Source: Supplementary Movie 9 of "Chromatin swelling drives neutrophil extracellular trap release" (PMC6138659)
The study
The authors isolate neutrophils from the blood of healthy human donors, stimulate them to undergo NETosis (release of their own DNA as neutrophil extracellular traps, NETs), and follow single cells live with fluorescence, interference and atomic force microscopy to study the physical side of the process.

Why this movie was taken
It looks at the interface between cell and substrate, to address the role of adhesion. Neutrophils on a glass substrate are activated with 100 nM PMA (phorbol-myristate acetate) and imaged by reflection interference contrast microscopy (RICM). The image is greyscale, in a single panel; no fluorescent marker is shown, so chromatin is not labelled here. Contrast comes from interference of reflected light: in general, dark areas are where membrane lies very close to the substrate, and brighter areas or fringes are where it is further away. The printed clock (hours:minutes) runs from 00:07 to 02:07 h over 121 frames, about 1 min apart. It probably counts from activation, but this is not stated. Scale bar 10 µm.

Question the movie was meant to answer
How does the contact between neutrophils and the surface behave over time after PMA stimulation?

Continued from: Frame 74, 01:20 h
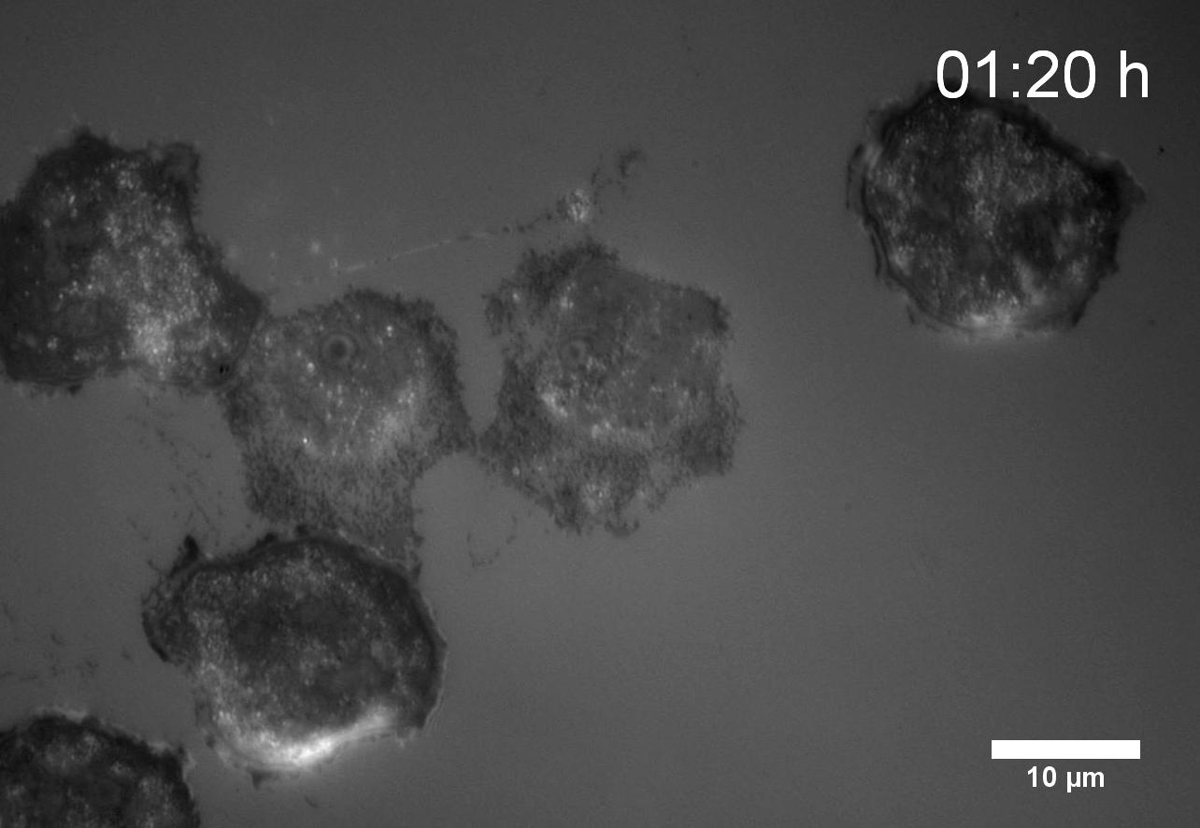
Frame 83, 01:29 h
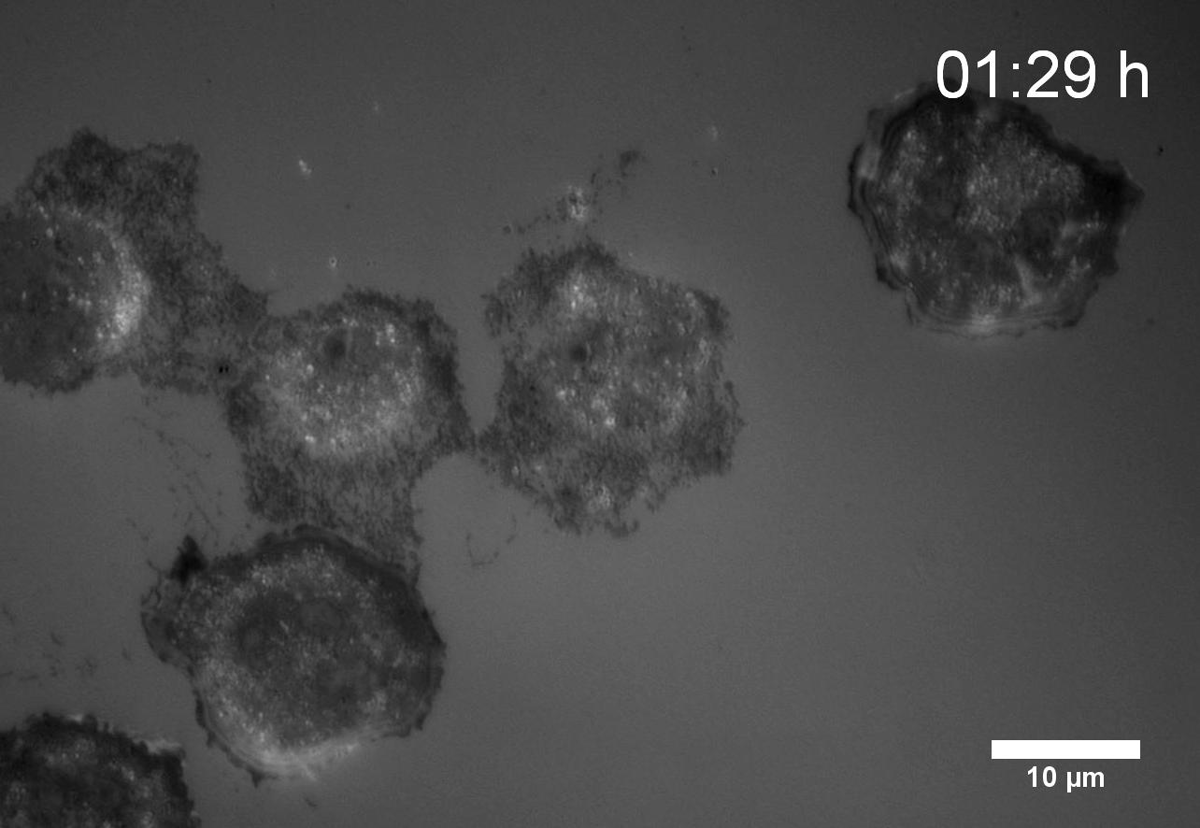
The outermost cell rounds up as I suspected, mostly between 01:21 and 01:25. Its flank toward the central cell becomes a flecked mosaic while the body edge, marked by a bright granular rim, pulls back by about 2–3 µm, chiefly within one minute, to lie about 8 µm inside the old flank tip. The footprint stays put, so the body withdraws and leaves its adherent membrane on the glass. The tether that ended at this cell disappears at 01:21 and stays lost, probably broken or detached as the cell lets go.

The central and next cells take a second step after rounding. Between about 01:20 and 01:25 their smooth round zones turn granular and the central cell's bright arc broadens, and afterwards their texture becomes much steadier. Membrane rupture or loss of internal pressure could do this, as could slower settling of the membrane; NET release remains unproven.

The lowest cell is probably approaching the first step: its long-lived crescent fades steadily, mostly after 01:23, and its underside becomes a smoother, paler disc inside a granular ring. Falling cortical tension would fit, yet its rim and side corner remain attached. The isolated cell still grips firmly.

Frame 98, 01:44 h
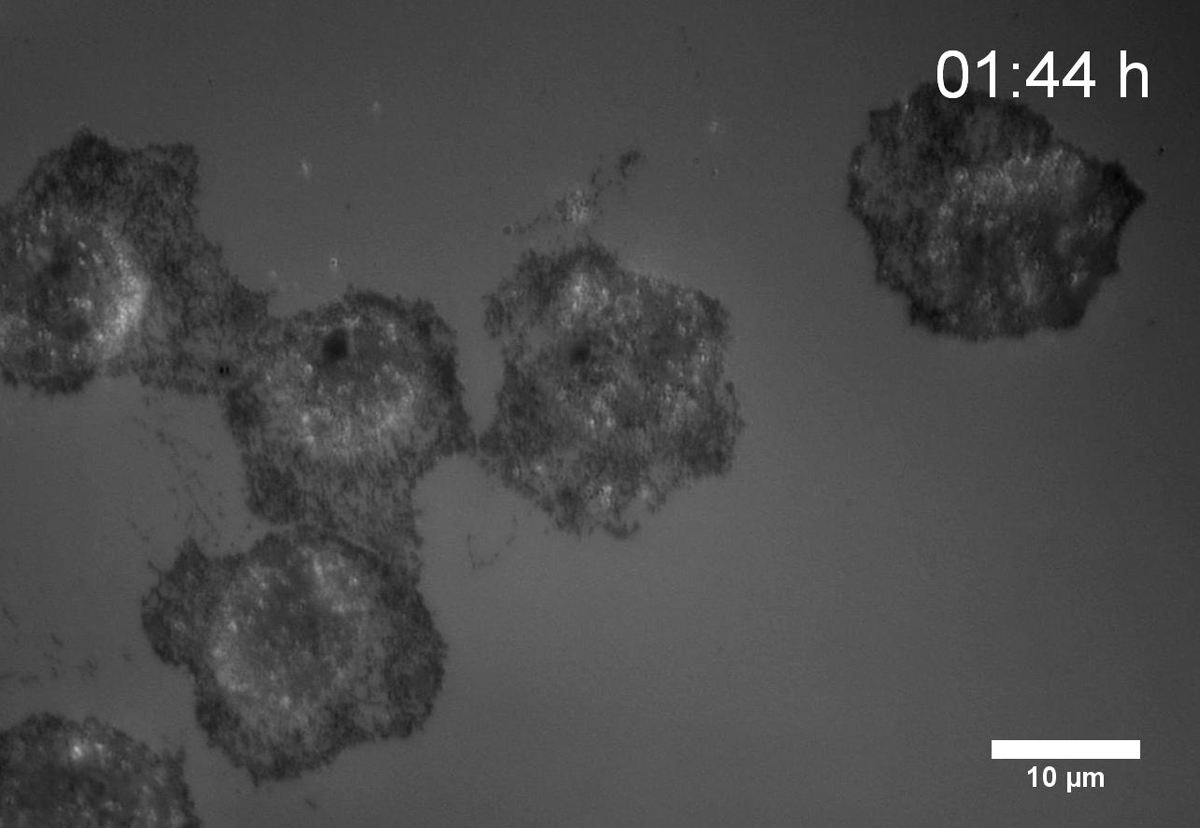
The lowest and sixth cells now round up off their margins, and the isolated cell begins to, each on its own schedule. The lowest cell follows the expected sequence: its crescent is gone by about 01:37, then between 01:39 and 01:44 its dark rim and side anchor break into flecks, starting on its outer lower flank, around a pale round zone about 10 µm wide. The sixth cell pales from about 01:41. The isolated cell loses its lifted, layered lower edge by about 01:39; after 01:41 its contact turns to mosaic on the flank facing the cluster, while the opposite side still holds dark contact.

Loss of raised edges before the mosaic, now in several cells, fits cortical tension falling before adhesion fails. Outlines barely move, so remnant membrane and adhesions probably still pin each footprint.

The outermost cell takes its second step around 01:38–01:39: the evenly dark zone under its body pales into patches within two minutes and then stays nearly still. The next cell slowly regains dark contact, and the central cell's dark spot, about 1.5–2 µm wide, steadily darkens, probably as slack membrane or released contents settle on the glass. Rupture and NET release remain unproven without a DNA label.

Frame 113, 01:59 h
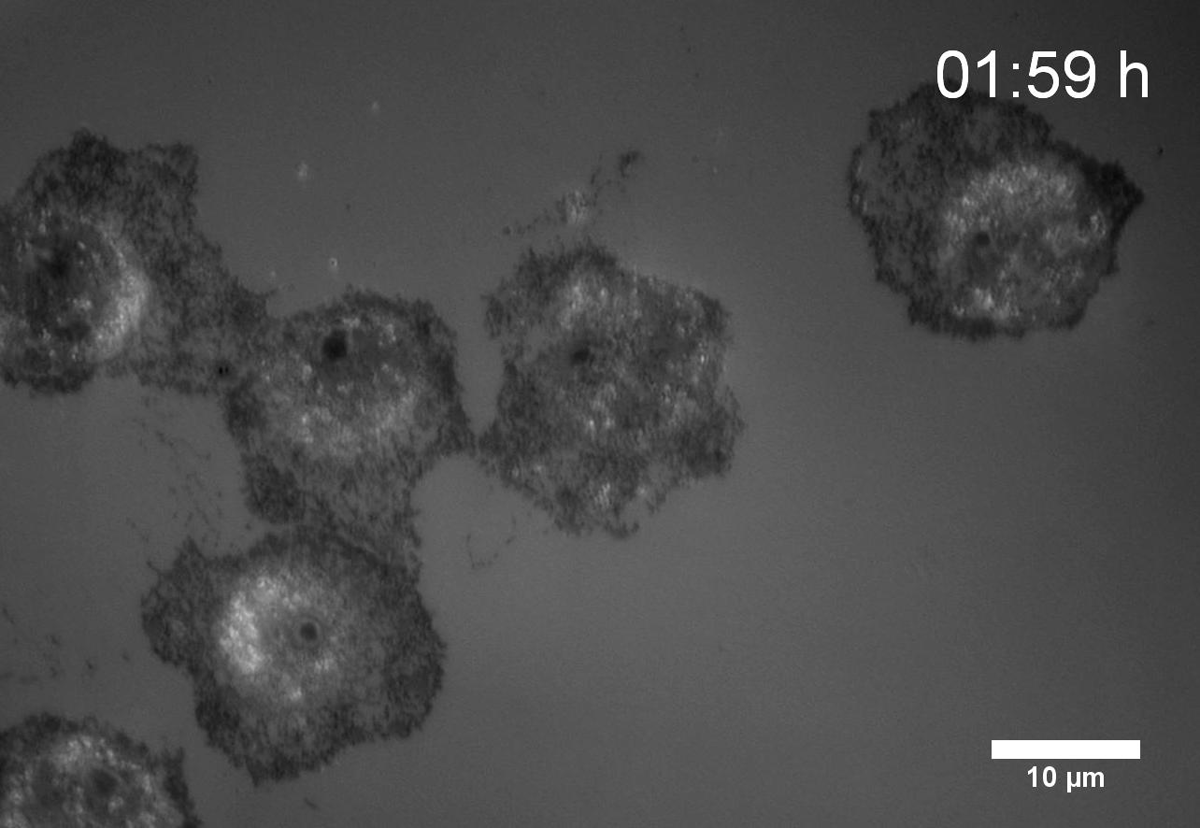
The lowest cell's underside reorganises sharply, probably as its swollen contents lose pressure. Its round zone smooths until about 01:49, then by 01:51 becomes a bright granular crescent around a small, faintly ringed spot, which darkens by 01:54 to roughly 1 µm across and then stays stable. The rings suggest a dimple where membrane or condensed material dips to the glass while the surrounding membrane lifts. Membrane rupture could do this within two minutes, as could detachment of a failing cortex; leaking cytosol would also alter contrast.

The sixth cell switches in the same way between about 01:45 and 01:48, turning bright and granular around a dark spot that then slowly darkens. The isolated cell repeats the sequence: its remaining broad contact gives way to a rounded zone around 01:47–01:49, then bright granular texture and a dark spot by about 01:54. All three switch 6–10 minutes after their margins broke up, so rounding and this second step are probably separate events.

The cells that rounded earlier, several with similar spots, barely change. All footprints stay pinned, so remnant adhesion outlasts collapse. NET release is still not shown.

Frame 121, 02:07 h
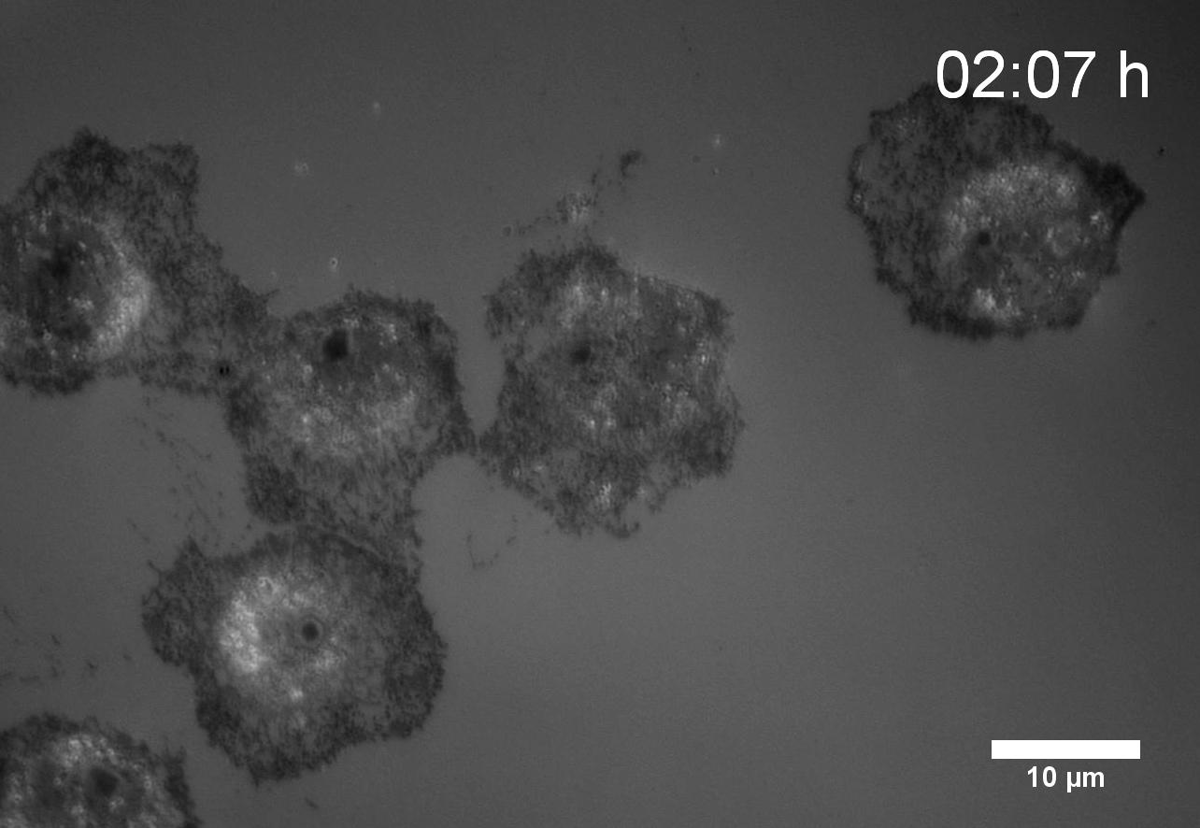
The neutrophils have become mechanically quiet: over these eight minutes none visibly spreads, retracts or comes off the glass, and the flecked mosaics, rounded zones and dark spots stay in place. Early on, margins lifted and re-attached within a minute, so this stillness suggests that actin protrusion and cortical contraction have stopped, leaving remnant membrane and adhesions passively pinned. The sixth cell is the main exception: its underside and dark spot keep darkening slowly, as if slack membrane or contents were still settling toward the glass. Fine bright grains also vary, mainly inside the isolated cell's rounded zone; thermal motion of loose membrane or granules could explain that. The isolated and lowest cells keep the darkest rims, perhaps because they let go late.

Across the movie, contact therefore spreads, holds a nearly fixed footprint, then breaks up cell by cell from about 01:08 to 01:54 as bodies round up and leave that footprint behind. This fits NETosis in place, with active adhesion lost late, but membrane rupture and NET release cannot be confirmed from RICM alone.

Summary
The neutrophils grip glass through an adhesive underside, probably held by integrins and shaped by actin protrusion against cortical contraction. PMA, through protein kinase C, probably favours spreading. From 00:07 to about 00:15 the cells enlarge their contact, by over half in several, while margins lift and re-attach within minutes. From then to about 01:07 footprints stay nearly fixed and remodelling gradually slows. Some edges remain raised, arched or layered, consistent with tension between anchors. Then each cell body appears to round up and pull off its margin, leaving a flecked mosaic of adherent membrane: the next cell at 01:08–01:10, the central cell at 01:13–01:16, the outermost cell at 01:21–01:25, and the lowest, sixth and isolated cells from about 01:39–01:42. About 6–16 minutes later the rounded zone abruptly changes texture, usually around a dark spot, and then nearly freezes. By 02:07 the cells are almost motionless but their footprints are still pinned. This fits the known course of NETosis, in which actin is degraded, the cell rounds (PMC4471680) and finally ruptures, but RICM shows neither chromatin nor rupture directly.

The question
The neutrophils first spread and strengthen their contact (00:07–00:15), then hold the footprint while redistributing grip inside it, and finally lose continuous close contact without releasing their outlines (01:08–01:54). Adhesion therefore persists for about an hour, and remnants outlast the collapse. The movie answers clearly how contact changes over time: compare 00:07 and 00:15 for spreading, 01:12 for one collapsed cell beside intact neighbours, and 02:07 for the end state. The companion movie on a treated plastic surface shows the same rounding with membrane left behind, so it is not peculiar to glass. It answers only partly why. Six cells in one field, without an unstimulated control or adhesion block, cannot show that PMA caused each step or that adhesion is required; in later work PMA-induced NETosis also occurred on non-adhesive PLL-g-PEG, whereas LPS-induced NETosis did not (PMC6781793).

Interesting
1. Raised margins settle before or as the mosaic forms. The lowest cell's bright crescent at 01:12 has become flecked contact by 02:07. Cortical tension may fall before the body rounds. I am moderately confident, since several cells do this, but most crescents face the same way, here and in the poly-L-lysine movie, so illumination probably shapes them, and leaking cytosol could also alter contrast. Test: RICM with traction force microscopy, an actin reporter and a permeability dye.

2. Collapse has two steps: the body rounds over a few minutes, then 6–16 minutes later the rounded zone switches within one to a few minutes and most cells show a dark spot about 1–2 µm across. The second step could be membrane rupture, and the spot a membrane dimple, condensed remnant or rupture site. The two steps are clear in all six cells, though the second is subtler in the next cell; their identity is a guess. Test: RICM with DNA, membrane and permeability dyes, then electron microscopy of the same cells.

3. The first three cells to collapse are touching neighbours (next, central, outermost). Dying cells may hasten neighbours through contact or released oxidants. Confidence is low: the lowest cell also touches the central cell, yet it starts some 25 minutes later, within a few minutes of the isolated cell. Six cells could order this way by chance. Test: vary density, add catalase, and compare timing across many cells.

